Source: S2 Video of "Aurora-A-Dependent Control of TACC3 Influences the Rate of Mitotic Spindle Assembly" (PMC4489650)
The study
The authors examine how the mitotic kinase Aurora-A and its substrate TACC3, a microtubule-associated spindle protein, interact. They edited both copies of the Tacc3 gene in DT40 cells, a chicken B cell line grown in suspension, and compared mitosis in the mutant lines with wild type.

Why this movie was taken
It is the example of a cell of the F543A line, in which phenylalanine 543 of TACC3 (equivalent to human F525, in the region studied for Aurora-A binding) is replaced by alanine. Companion movies show a wild-type cell and cells with a larger TACC3 deletion. The cells were transfected with GFP-tubulin, which labels microtubules; here it is a single greyscale panel. Chromosomes and the nuclear envelope are not labelled. Spinning-disc confocal time-lapse, one frame every 3 min; some frames in the file may be repeats. No clock or scale bar is visible in the frames supplied, and the scale is not stated. No drug treatment is mentioned for this movie.

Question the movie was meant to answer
How are microtubules organised over time as a cell with this TACC3 mutation goes through mitosis, and how long do the stages take?

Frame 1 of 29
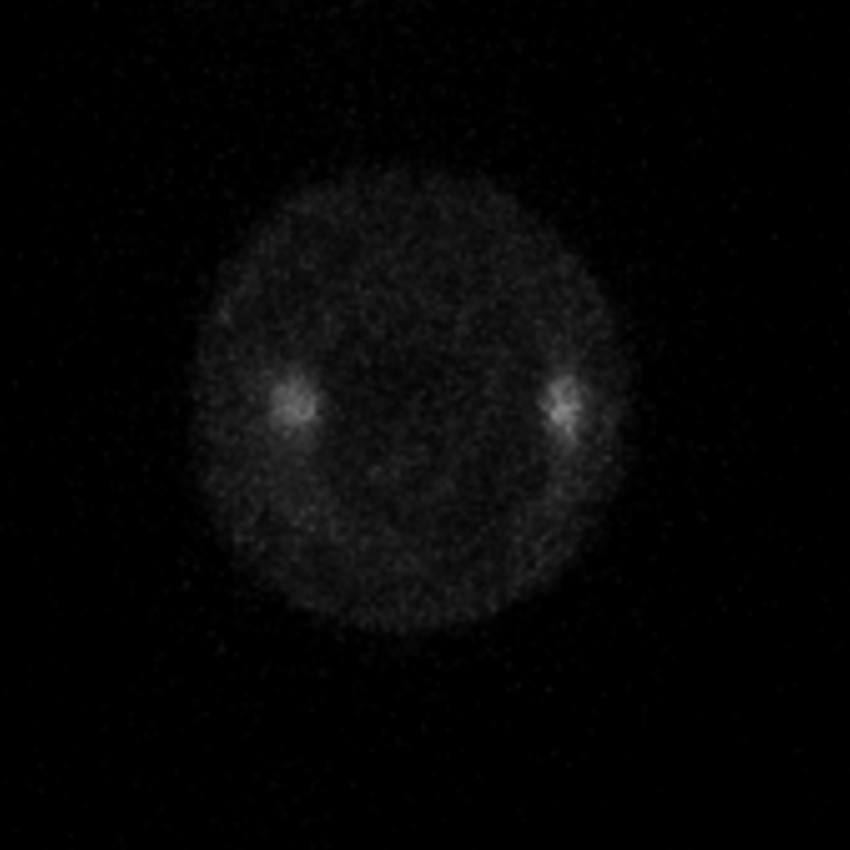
This chicken B cell is in late prophase, with its two centrosomes already on opposite sides of what is probably an intact nucleus. GFP-tubulin is concentrated in two compact asters, and the central region between them is dimmer than the surrounding cytoplasm, as expected if the nuclear envelope still excludes soluble tubulin. The envelope is unlabelled, so this staging is an inference. No spindle fibres join the asters yet, and most tubulin appears as diffuse cytoplasmic signal, a pool of subunits available for assembly.

In vertebrate cells generally, centrosomes mature and nucleate more microtubules at mitotic entry, motors such as Eg5 push them apart, and envelope breakdown then lets microtubules reach the chromosomes and build a bipolar spindle. Aurora-A promotes this assembly, partly by phosphorylating TACC3, which then joins clathrin and the microtubule polymerase ch-TOG on spindle microtubules and stabilises kinetochore fibres. The F543A change alters the TACC3 region studied for Aurora-A docking, so it may weaken that phosphorylation and TACC3's recruitment.

The movie asks whether this cell builds and keeps an organised spindle, and how long each stage takes. Centrosome separation, at least, has been achieved here; its timing is unknown because it preceded filming.

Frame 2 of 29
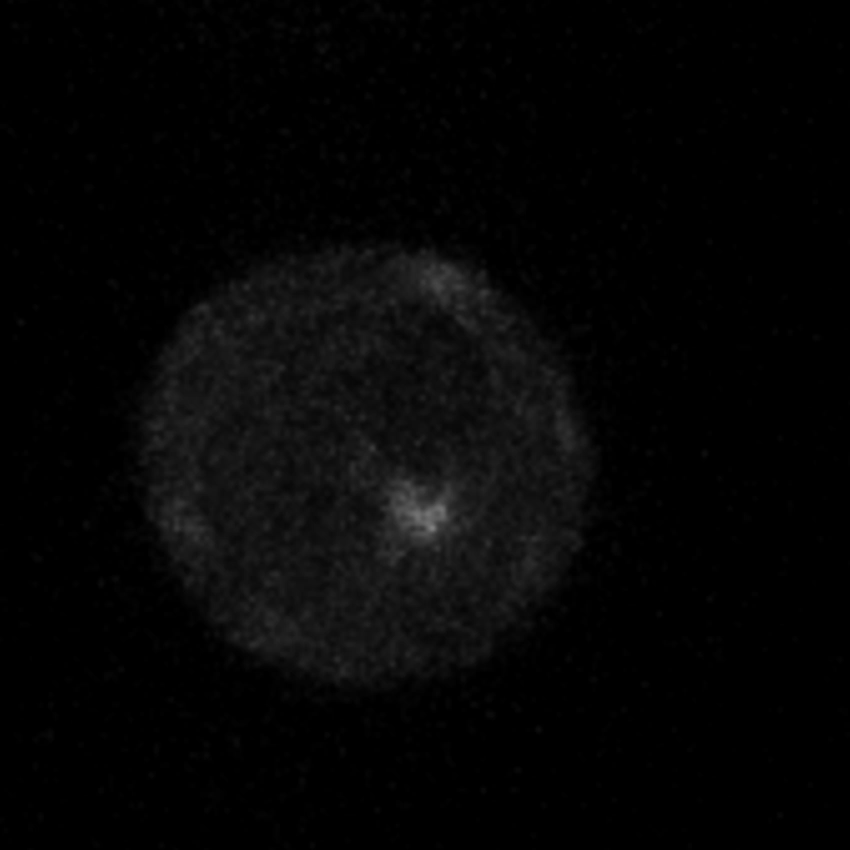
The cell has still not built a bipolar spindle, although its centrosomes keep nucleating microtubules. One aster stays bright but now lies deeper in the cell, and short arms splay from it toward the dim zone where the nucleus or chromosomes probably sit. The only candidate for its partner is a fainter, broader tubulin patch near the cortex, on the far side of that zone. No fibres bridge the two.

The partner probably lies partly outside the focal plane. DT40 cells grow in suspension, and this one has shifted since the last frame, so rolling could move the axis between the centrosomes. Real centrosome movement, or loss of microtubules from one aster, would look similar, so this is not yet evidence of a pole defect caused by F543A.

The splayed arms could be microtubules searching for chromosomes after envelope breakdown, or bending around an intact nucleus. The dim zone is less sharply defined than before, but breakdown cannot be timed from this frame.

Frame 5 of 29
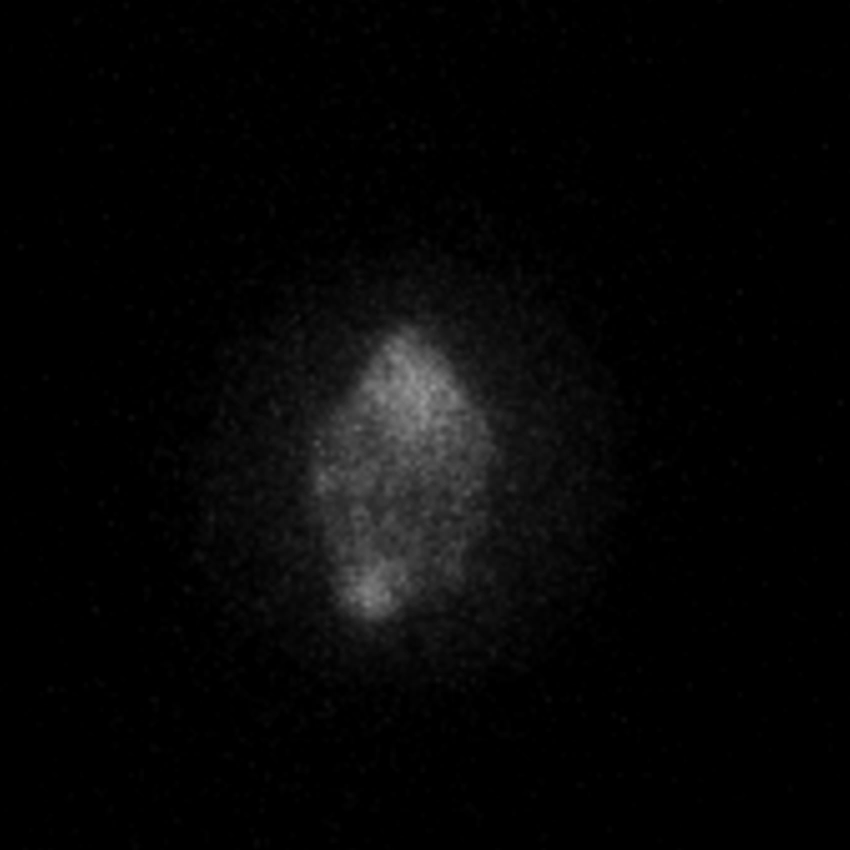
The cell has entered prometaphase and assembled a bipolar spindle. Halfway through the interval both asters still lay on opposite sides of a dim zone with tubulin arcs around it. That zone was less dim than before, and a short fibre ran from one aster over or into it, so the section may have grazed the nucleus or the envelope may have begun to leak. Then, within one frame step (about 3 min), GFP-tubulin filled the space between the asters and the surrounding cytoplasm dimmed. Such an abrupt switch probably marks nuclear envelope breakdown, after which tubulin enters the former nuclear region and polymerises near the chromosomes as well as at the centrosomes. Part of the rather uniform signal may be free tubulin, which in other cells concentrates in this region after breakdown, so it cannot all be read as fibres.

The second aster came back into clear view before assembly, which favours rolling or focus over pole loss in the last note.

F543A therefore does not block bipolar assembly here. One pole tapers while the other end is broader and ragged, with tubulin concentrated to one side. This may reflect an immature or tilted spindle. Chromosome alignment cannot be judged.

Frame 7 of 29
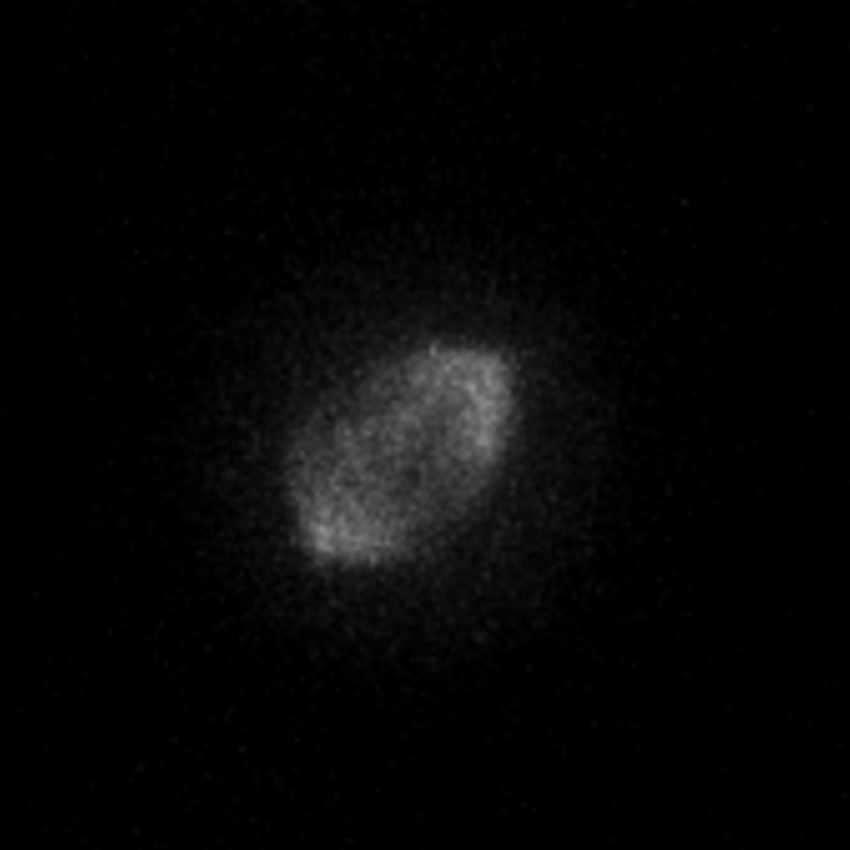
The cell remains in prometaphase or early metaphase, and its spindle stays bipolar while turning by nearly 40° within about 3 min. Dynein pulling on astral microtubules could rotate the spindle, but this suspension cell may simply have rolled; without a cortical landmark the two cannot be separated.

The spindle keeps about the same length, so there is no sign of anaphase. GFP-tubulin is now more evenly shared between the ends, weakening the earlier impression of one dominant pole. Both ends are broad and blunt, however, with tubulin spread along their edges rather than gathered at a point. The dimmer middle probably holds chromosomes, which displace tubulin, but no clear metaphase plate can be inferred.

Blunt poles and few distinct fibres could reflect poor pole focusing or weak kinetochore-fibre bundling, plausible if F543A reduces TACC3 recruitment. A tilted spindle blurred in one optical section would look similar, and the wild-type companion cell also shows blunt, uneven poles, so a mutant defect is not established.

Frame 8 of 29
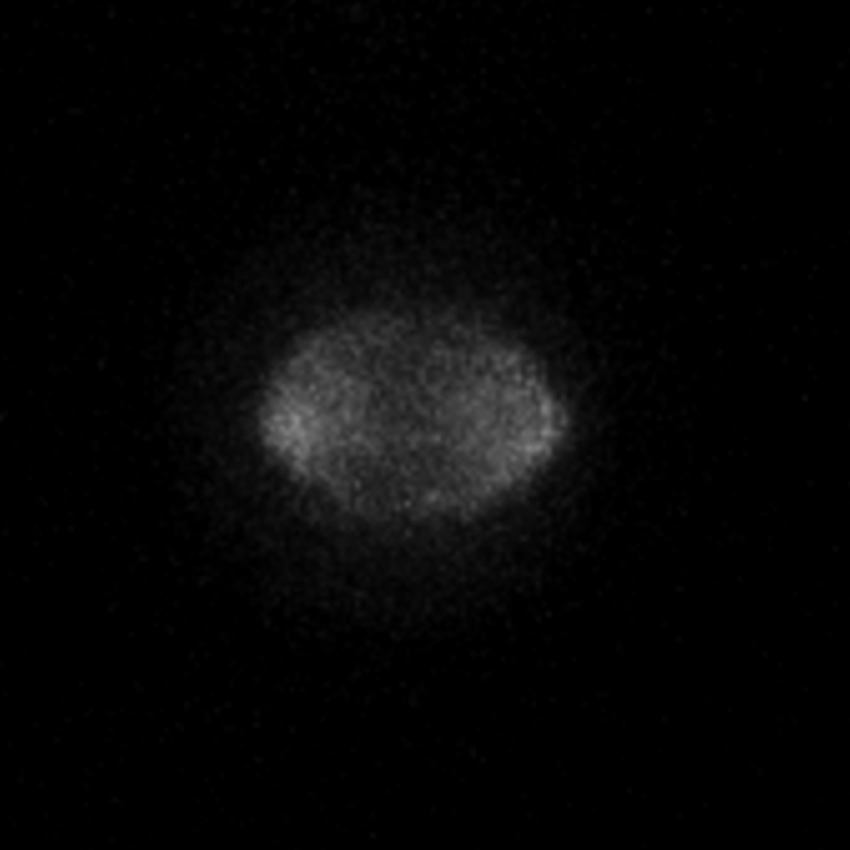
The spindle is still in prometaphase or metaphase and its poles now look better focused, with GFP-tubulin tapering toward both ends and gathering most compactly at one. The blunt poles of the last note were therefore at least partly transient, or an effect of tilt, rather than a fixed defect of this F543A cell. The far end still carries tubulin as a curved rim, so focusing looks uneven.

A dimmer zone now crosses the middle, roughly perpendicular to the spindle axis. Chromosomes gathering near the equator would displace microtubules in this way, but without a DNA label a formed plate cannot be confirmed, and sparse central microtubules would look similar.

The axis has turned by about another 45°, this time in one frame step (nominally 3 min), so spindle rotation or cell rolling continues. Pole-to-pole length rises only slightly, which a flatter orientation could explain, and no cleared midzone or furrow suggests anaphase.

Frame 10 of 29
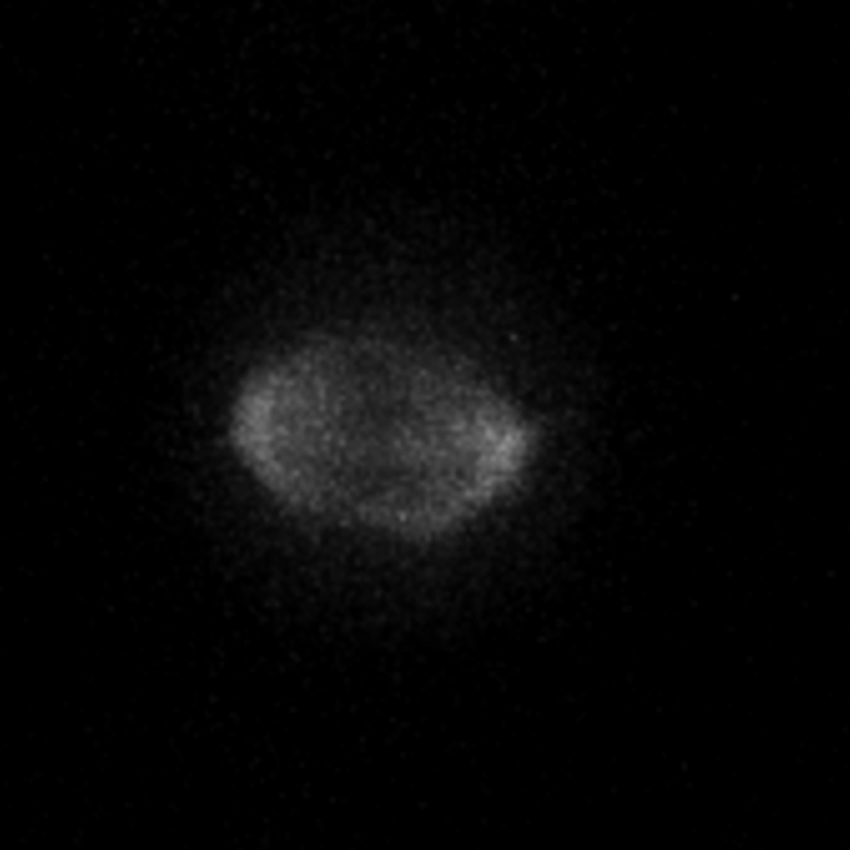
The spindle is holding a bipolar state, still in prometaphase or metaphase. Its pole-to-pole length and width have barely changed in about 3 min, and the fast turning has slowed to a slight tilt of the axis. Constant length suggests that outward sliding by motors and inward forces are balanced, with anaphase not yet triggered.

The more focused pole has swapped ends: GFP-tubulin now tapers to a compact spot at the formerly rim-like pole, while the opposite pole has spread into a curved rim. The uneven focusing in the last note is therefore not a lasting defect of one pole. The spindle probably tilts through the optical section, though fluctuating pole focusing in this F543A cell remains possible.

The dim central zone persists obliquely between the halves, consistent with chromosomes near the equator. About 9 min after the spindle first appeared at probable envelope breakdown, the cell may still be satisfying the spindle checkpoint, and nothing here suggests a delay.

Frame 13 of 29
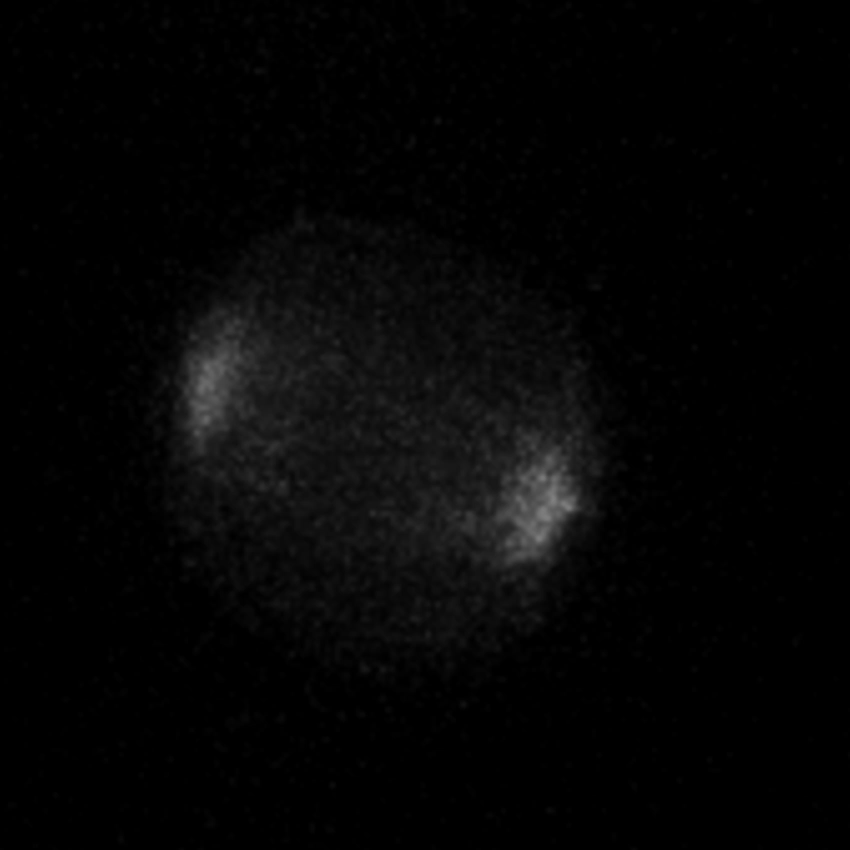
The cell has entered anaphase: its spindle first held metaphase length for about 3 min, then the poles moved about 40–50% farther apart within the next 3-min step. GFP-tubulin shrank from two broad half-spindles into compact caps close to opposite sides of the cortex, as expected when kinetochore fibres shorten (anaphase A) while sliding or cortical pulling separates the poles (anaphase B). Tilt alone could lengthen the projected spindle but would not explain this redistribution.

The dim zone across the spindle just before this now more probably marks aligned chromosomes. In vertebrate cells generally, satisfying the checkpoint activates APC/C, freeing separase to cleave cohesin. Cytoplasmic tubulin now reaches the cell margin, probably including released subunits. No furrow or dense central spindle is visible yet.

Probable breakdown to anaphase took about 15 min. F543A therefore did not prevent anaphase onset here, nor visibly delay it: the wild-type companion cell needed about 24 min. Earlier work reported that this mutation shortens the stage by about 5 min in DT40 cells (PMC5897774), although one cell of each genotype cannot test that.

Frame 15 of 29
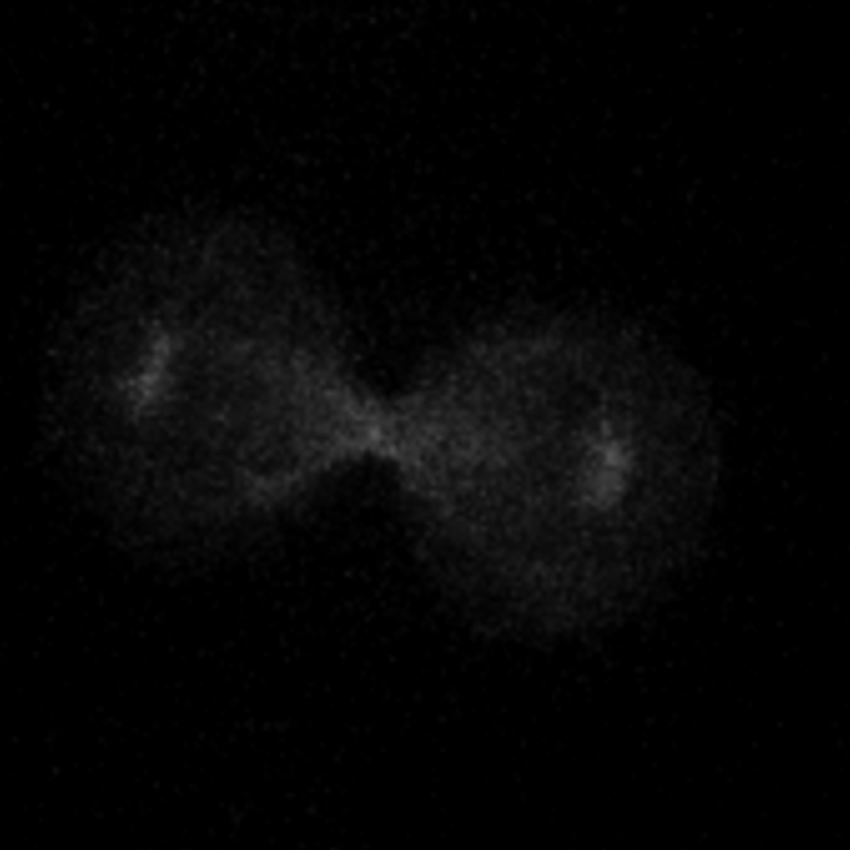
The cell is well into cytokinesis, probably late anaphase to telophase. Within about 3 min the round cell became a dumbbell, with a furrow pinching it to a narrow neck between daughters of similar size. This supports the earlier call of anaphase over a tilted metaphase spindle.

GFP-tubulin now spreads from the neck as a fan into each daughter and is most concentrated at the neck itself. These are probably central-spindle microtubules being gathered by the contractile ring. In animal cells generally, PRC1 and centralspindlin bundle them and help activate RhoA, which drives actomyosin constriction. A mature midbody is not yet evident, and the daughters remain connected.

The polar tubulin masses are about 30% farther apart, smaller and dimmer, and now lie away from the outer cortex as the daughters round up. Spindle disassembly fits, though bleaching or focus may contribute. F543A did not prevent furrowing or visible midzone organisation here, and the wild-type companion furrows just as fast.

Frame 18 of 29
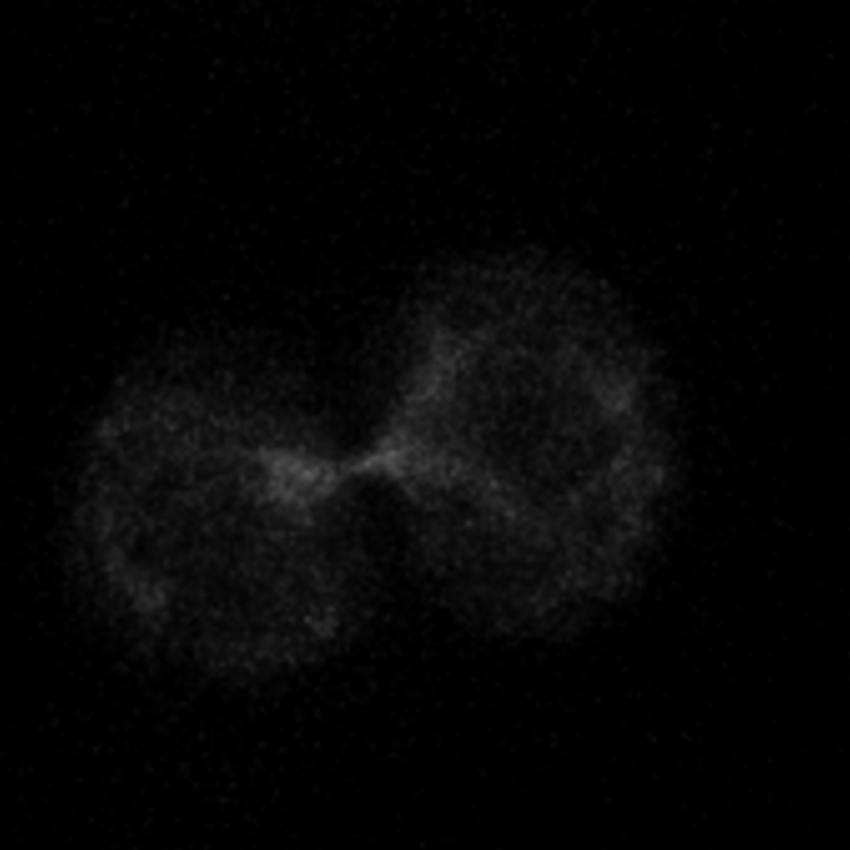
The cell is in telophase, and its daughters are returning to interphase while still joined by a thin bridge. Over about 6 min the furrow first squeezed the fan of central-spindle microtubules into a dense bundle through the neck. The bridge then thinned and shortened, and GFP-tubulin now flares from it into both daughters. This is probably a forming midbody, where in animal cells generally the bundled microtubules persist until ESCRT-III completes abscission. Abscission has not visibly happened.

The polar tubulin masses shrank to small spots early on and are now only diffuse patches near the far cortex, supporting spindle disassembly. One daughter has a large dim zone bordered by tubulin, most simply a nucleus whose re-formed envelope excludes it, with an interphase array growing around it. The other daughter shows this less clearly.

The daughters have also drawn closer together, perhaps by relaxing as constriction ends, though tilt could contribute. F543A did not prevent near-complete ingression or spindle disassembly here.

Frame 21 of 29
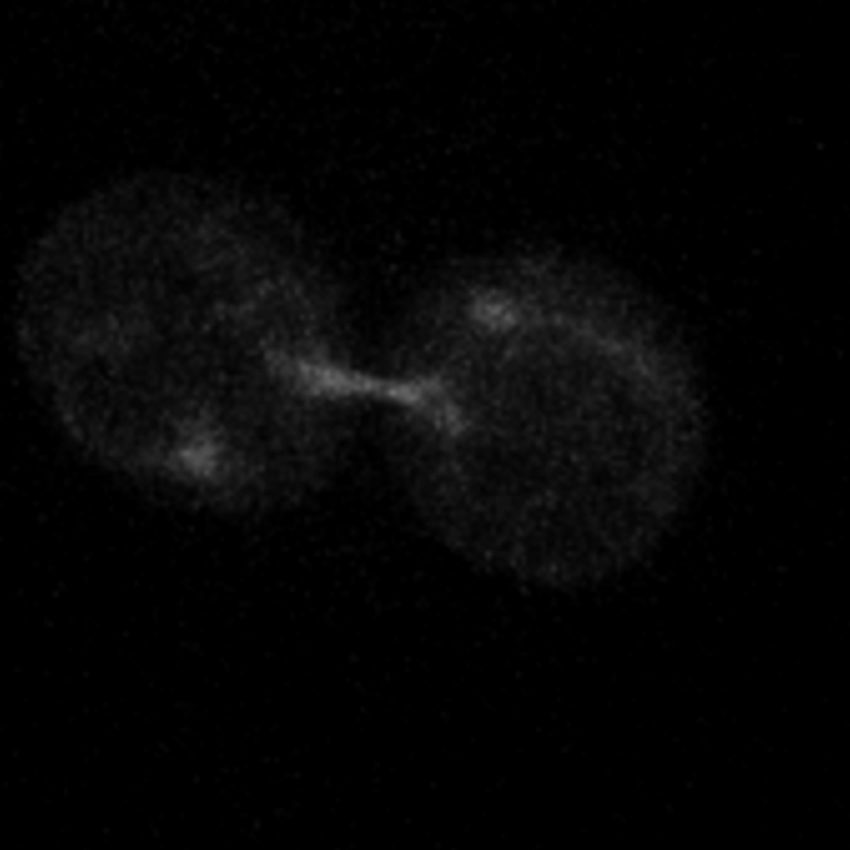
The daughters are settling into interphase organisation while still joined by a maturing bridge. Over about 6 min the loose fans flanking the neck persisted at first, but GFP-tubulin is now gathered mainly into one narrow bundle running continuously between the cells. Central-spindle microtubules are probably being compacted or trimmed into a midbody bridge; its continuity gives no sign of abscission. The daughters' centres have moved about a third farther apart, reversing their earlier approach, so that approach was transient or partly a tilt.

Each daughter now has a compact tubulin focus, probably its centrosome. The diffuse patches first near the far cortex came to lie at the sides of the daughters, then sharpened, with the focus in one daughter ending clearly nearer the bridge. If these are the same structures, the centrosomes are travelling around the nuclei. In mammalian epithelial lines centrioles often move along the new nuclear envelope, but reach the bridge only occasionally (PMC2893098). Independent rolling of the daughters could contribute.

From that daughter's focus, an arc of tubulin skirts the large dim zone, supporting a re-formed nucleus and a new interphase array. The polar fading noted earlier was therefore not permanent loss of centrosomal nucleation in this F543A cell.

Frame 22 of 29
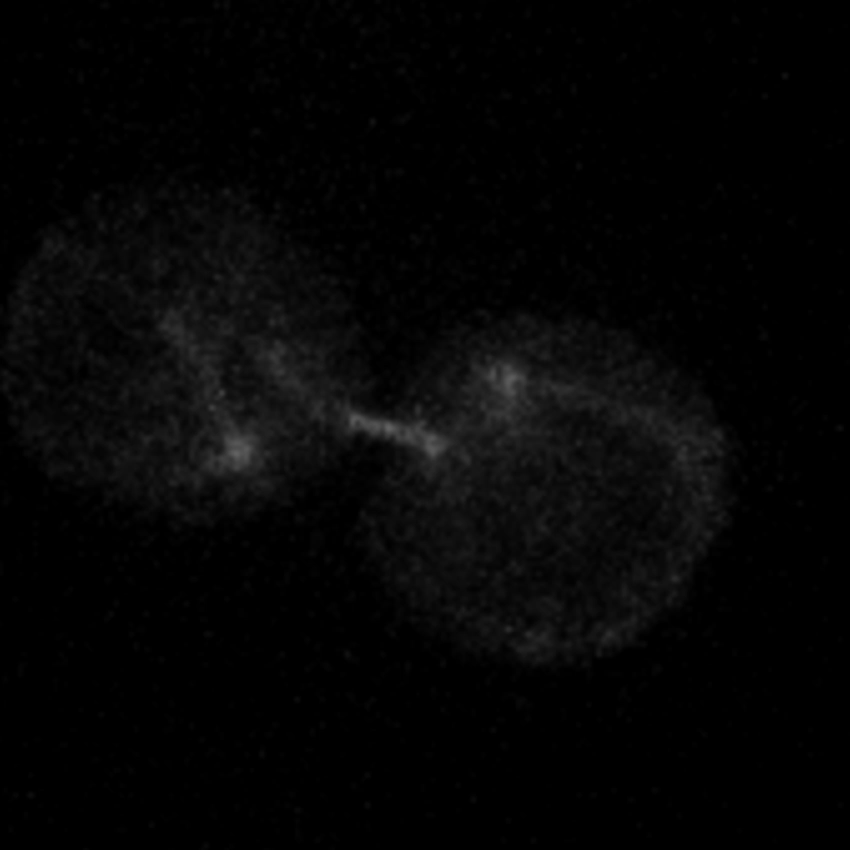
The daughters are compacting their midbody bridge while interphase arrays grow from their centrosomes. In one frame step (nominally 3 min), the bright GFP-tubulin bundle shortened to roughly half its length. It lost its splayed end in one daughter, and only a faint tail remains in the other. Microtubules outside the stable antiparallel overlap are probably depolymerising, although the tail could partly be leaving the focal plane. The bundle stays continuous through the neck, so abscission is still not evident.

The daughter whose centrosome lagged now has its focus closer to the bridge, while the other focus keeps nearly the same distance. This fits centrosome travel toward the bridge, but rolling is not excluded. A new arm of tubulin extends from the lagging focus beside a dim zone, probably microtubules skirting that daughter's nucleus, which was less clear before. The other daughter's arc now follows its dim zone farther round. Interphase nucleation therefore appears to recover in both daughters of this F543A cell.

